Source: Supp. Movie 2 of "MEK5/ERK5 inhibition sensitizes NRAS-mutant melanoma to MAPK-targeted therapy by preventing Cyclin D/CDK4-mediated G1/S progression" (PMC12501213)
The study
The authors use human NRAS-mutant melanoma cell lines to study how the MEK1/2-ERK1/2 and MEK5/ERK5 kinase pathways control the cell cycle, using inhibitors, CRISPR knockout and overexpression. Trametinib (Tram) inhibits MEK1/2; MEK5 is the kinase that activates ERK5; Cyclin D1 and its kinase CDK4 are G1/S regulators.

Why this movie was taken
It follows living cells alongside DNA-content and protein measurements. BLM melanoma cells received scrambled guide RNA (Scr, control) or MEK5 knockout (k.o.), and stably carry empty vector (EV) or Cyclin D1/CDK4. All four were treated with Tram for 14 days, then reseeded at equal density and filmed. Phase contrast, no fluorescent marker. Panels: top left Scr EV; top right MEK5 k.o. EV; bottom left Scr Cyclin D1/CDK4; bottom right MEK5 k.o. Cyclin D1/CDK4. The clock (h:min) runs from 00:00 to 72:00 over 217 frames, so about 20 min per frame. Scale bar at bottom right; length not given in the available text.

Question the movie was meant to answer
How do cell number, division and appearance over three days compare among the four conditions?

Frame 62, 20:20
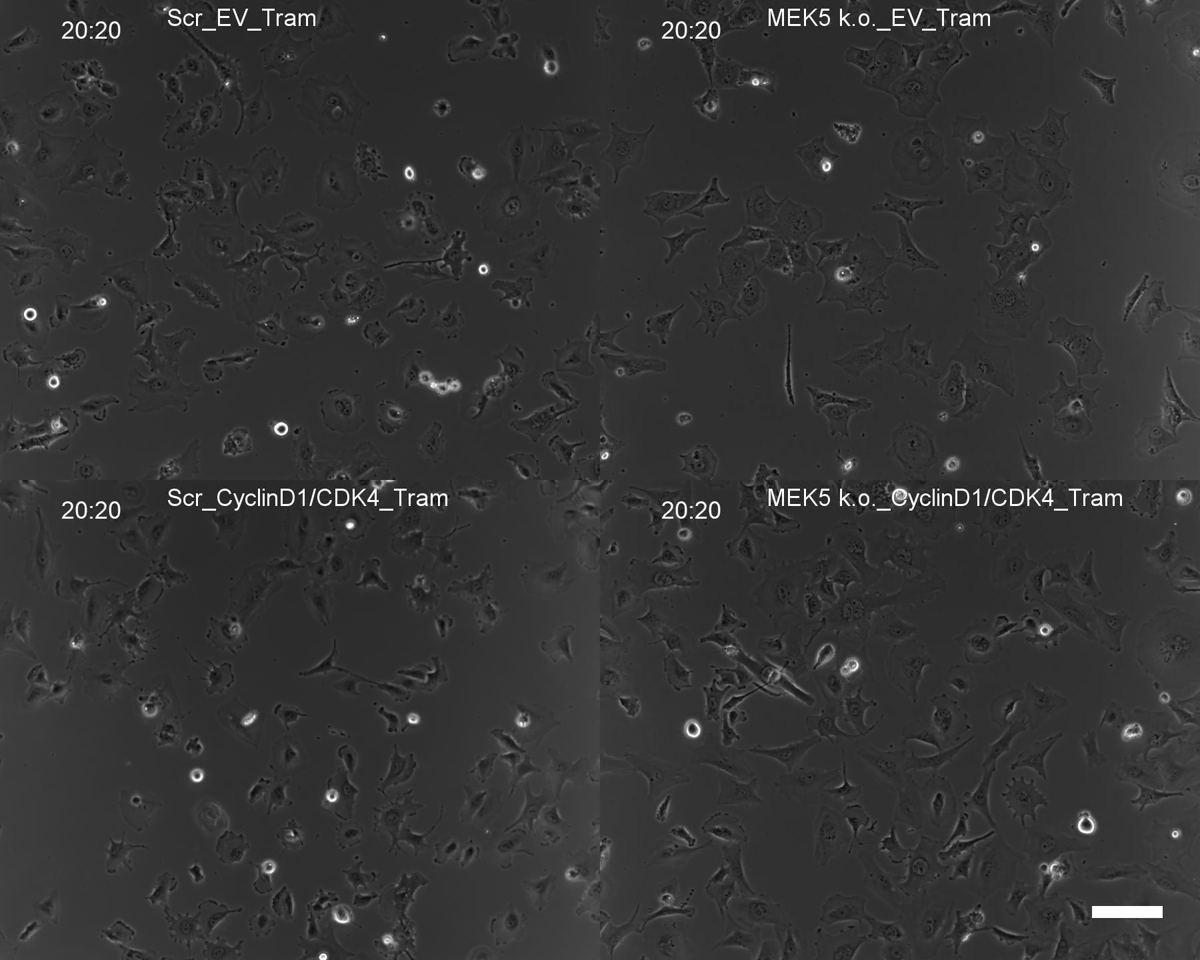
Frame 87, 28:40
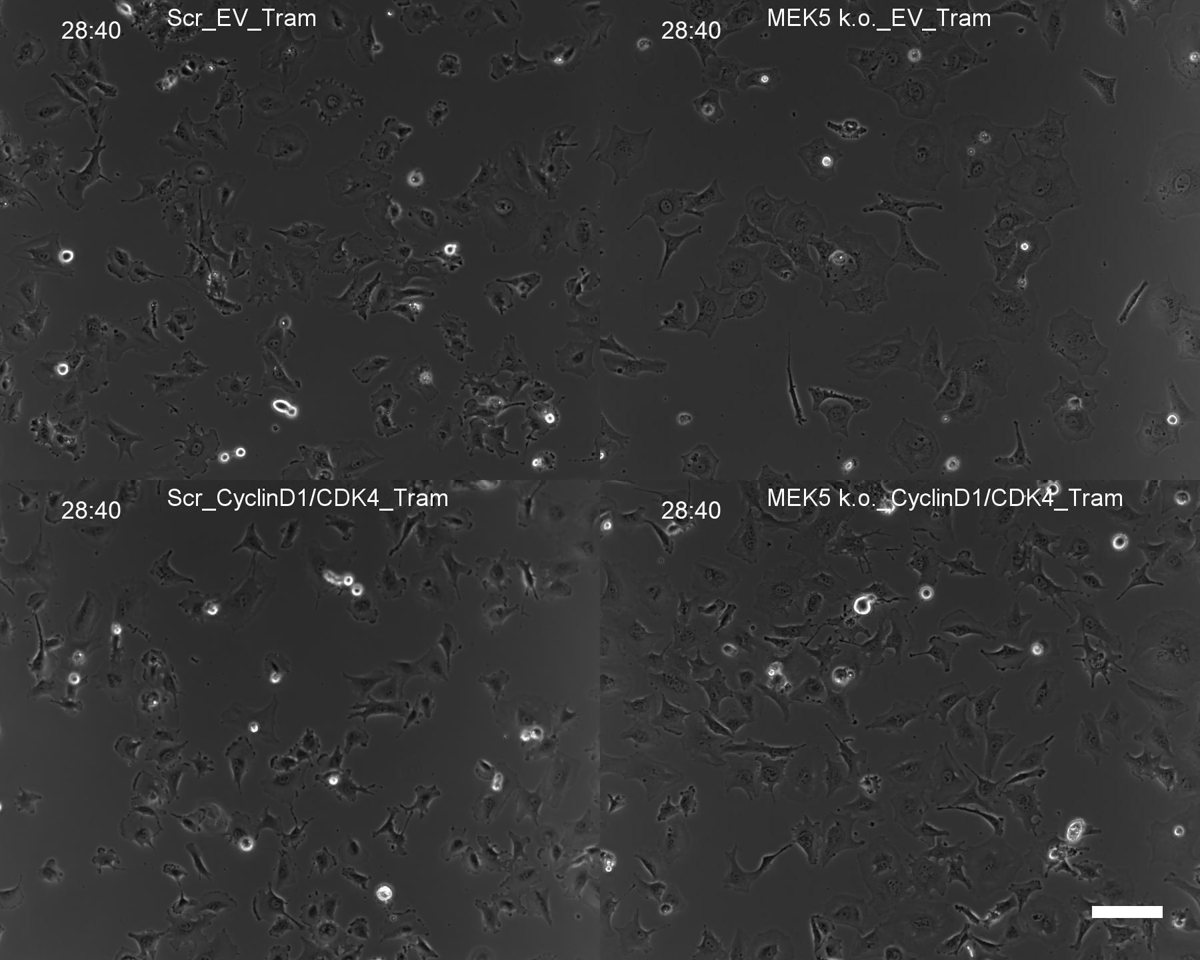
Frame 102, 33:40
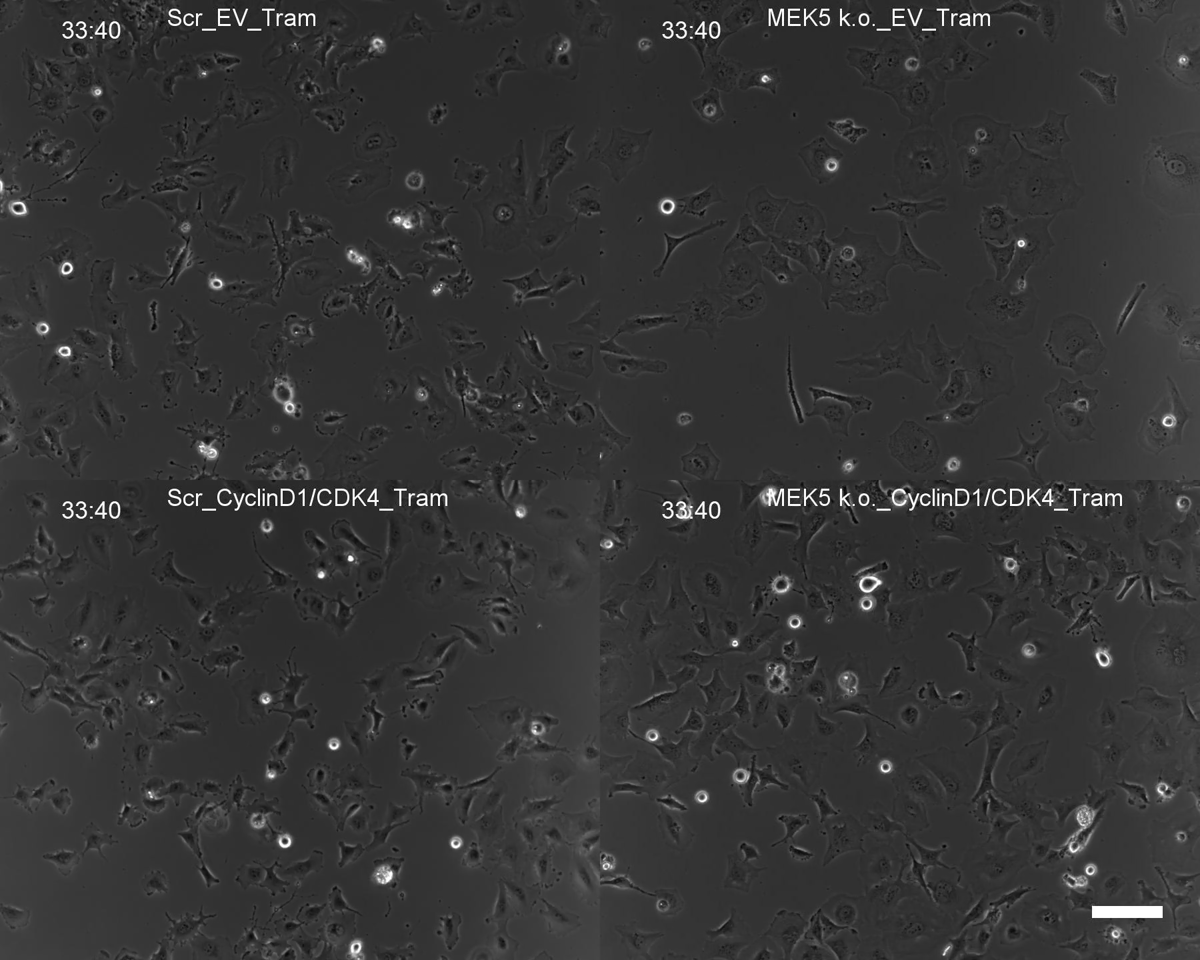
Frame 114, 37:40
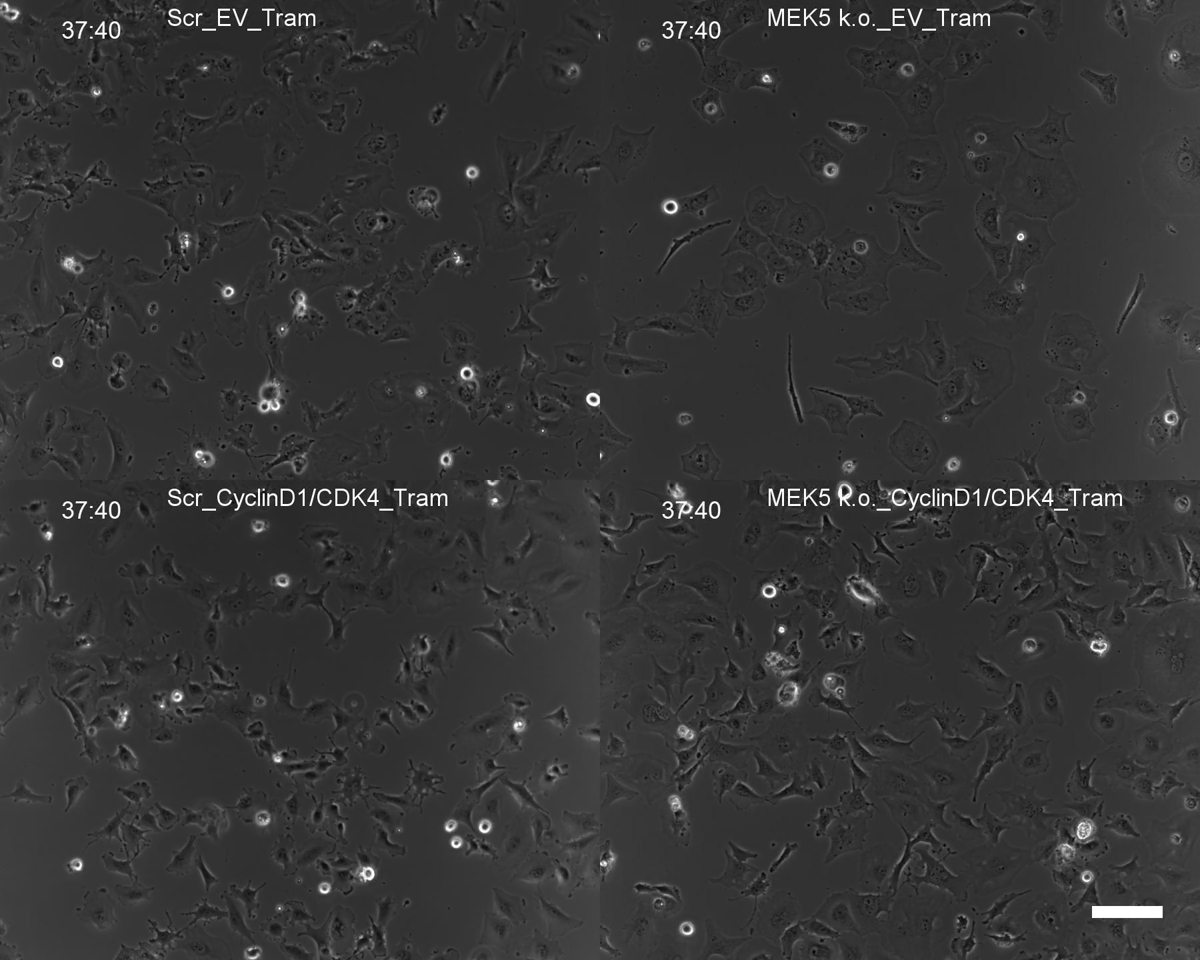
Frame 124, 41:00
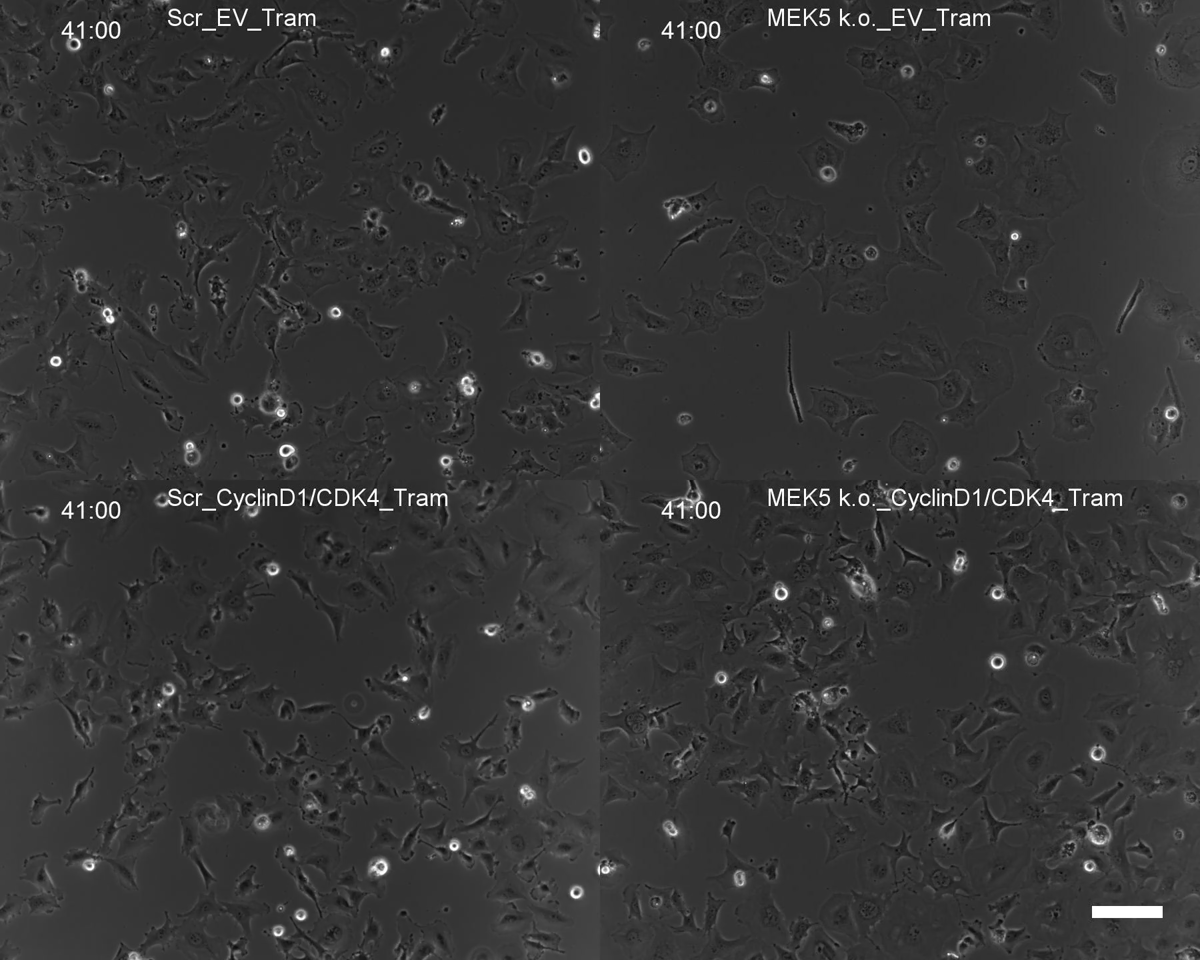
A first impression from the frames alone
Added Cyclin D1/CDK4 may push some giant cells into a mitosis they cannot complete. Seen: one broad cell with an oversized, lobed nucleus rounds by 13:40, stays refractile for over ten hours, deforms after 24:20 and is granular by 28:40. Another rounds at 25:20-26:20, elongates at 35:40 without separating and is swollen and granular by 46:40. Smaller neighbours divide in one to two hours. Inference: the rescue could have a cost, with polyploid or replication-stressed cells driven past G1/S and then dying or slipping. Known: polyploid cells and unrepaired DNA can delay mitosis. Without chromatin labelling, rounding for another reason remains possible.

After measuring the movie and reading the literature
Trametinib-treated melanoma cells sometimes get stuck while dividing
Two very large melanoma cells do round up for about ten hours and then fail to divide, but cells without added Cyclin D1/CDK4 do the same in the same experiment, so the movie does not show that Cyclin D1/CDK4 causes the failure.

The tests that would settle cause (labelled chromatin, ploidy, drug washout, replicate fields) cannot be run on these files. What follows is what phase contrast allows.

The two giant cells are real. In the MEK5-knockout culture with Cyclin D1/CDK4, a broad cell with two touching nuclear outlines rounds at 13:40, stays a smooth bright ring until 25:00, then blebs, stretches into a bent bar, does not separate and turns granular. A second, with one large nucleus, is round from 25:40 to 35:00, elongates without cleaving and swells. Rings in this panel last a median of one hour. Retraction, smooth rounding and late elongation suggest a prolonged mitosis with failed exit; that is inference.

The proposed role of Cyclin D1/CDK4 is not supported. Long rounding that I could follow from a flat cell occurs in at least 4 of 122 ring tracks in scrambled empty vector and 2 of 19 in knockout empty vector, against 4 of 166 in the rescued panel and 2 of 94 in scrambled Cyclin D1/CDK4. One scrambled empty-vector cell rounds for about eleven hours, elongates without separating and dies. Raw counts, which include dead cells, are 12/122, 6/19, 8/166 and 6/94 in the same order. One field per condition cannot exclude a modest effect on rate.

Size is unresolved. Of 21 large tracks in the rescued panel, 12 elongate or cleave after about an hour, three are long and six are unusable. Yet long rings are 2 of 12 among the largest and 5 of 137 among ordinary cells, so polyploidy may contribute. Scrambled empty vector has only four tracks that large and knockout empty vector none, too few to serve as a control for giants.

The companion movie hints at drug exposure. At least 5 of 107 tracks under trametinib with empty vector round for over four hours from a flat cell, two for almost nineteen, against at most 1 of 102 and 1 of 155 untreated. High density in untreated fields weakens this, and the slow untreated Cyclin D1/CDK4 cell seems to divide.

Published work makes a drug effect plausible: MEK inhibition causes chromosome alignment errors in HeLa, and cells escaping G1 arrest under MEK inhibition under-express fidelity genes. I put about 50% on trametinib as cause and about 85% on the transgene not being required.

The source paper reports restored mitosis and cytokinesis only; Fig. 6 and Supp. Fig. 6 show BrdU, singlet-gated DNA profiles and blots. The long roundings are unreported there but of a known kind.

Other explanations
1. Cyclin D1/CDK4 drives giants into mitoses they cannot finish. For: A and B are among the largest cells; k.o. EV cells are otherwise arrested (BrdU 4% versus 42%, Fig. 6C), and no EV ring track of A's or B's size lasted >=4 h (Scr EV 0 of 4 and k.o. EV 0 of 0 at >=250 px), so for giants alone the control is too small to decide. Against: long rounding without the transgene; no raw excess, 8/166 versus 12/122; 12 of 21 large tracks here are quick. About 15%.
2. Polyploidy or binucleation sets the delay. For: A's paired nuclei, B's large nucleus, multipolar-looking neighbours, 2/12 versus 5/137 by size. Against: most large cells are quick, and Scr EV long cases are of ordinary or moderate size. About 40% as a contributor, overlapping with the best reading.
3. Rounding is detachment or dying, not mitosis. For: no chromatin label. Against: retraction, smooth ring, late elongation. About 15%.
4. Artefact or debris for A and B. Against: followed frame by frame from flat cells. <3%.

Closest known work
Nearest opened: PMC8131738 (passages): MEK inhibitor U0126 or an ERK2 inhibitor raises chromosome alignment errors in HeLa. Same: MEK/ERK inhibition disturbs mitosis. Differs: HeLa; no ten-hour arrest in the passages read. What is left as new is only the phase-contrast description of 8-19 h rounding, with failed elongation in some, in trametinib-treated NRAS-mutant melanoma.
PMC9575185 (opened, passages): escape from G1 arrest under MEK inhibition with low fidelity-gene expression; COLO205 cells, long mitosis not reported in passages read.
PMC7979728 (opened, passages): melanoma escapees from BRAF inhibition have replication defects and DNA damage; failed mitosis not reported in passages read.
PMC8922273 (opened, passages): release from prolonged CDK4/6 arrest leads to replication failure and missegregation; inhibitor washout, RPE1 in passages read.
PMC3208627 (not opened; abstract): p53-defective tetraploid cells often divide multipolarly.
PMC9287415 (not opened; abstract): oncogenic BRAF suppresses cytokinesis.

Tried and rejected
Ring tracking also picks up time stamps, title letters and dead cells, so long tracks were inspected in galleries; only part of the raw long tracks could be followed from a flat cell. Tracks fragment, so some durations are lower bounds. The detector recovers A, B and ordinary one-hour divisions. First attempts at Movie 1 failed and a faster filter was used, so sizes and counts are not comparable between movies. No significance test is claimed: one field per condition. Nuclear area before rounding was not measured. My earlier statement that giant size does not decide the outcome was too strong and is withdrawn: 2/12 versus 5/137 leaves an effect possible.

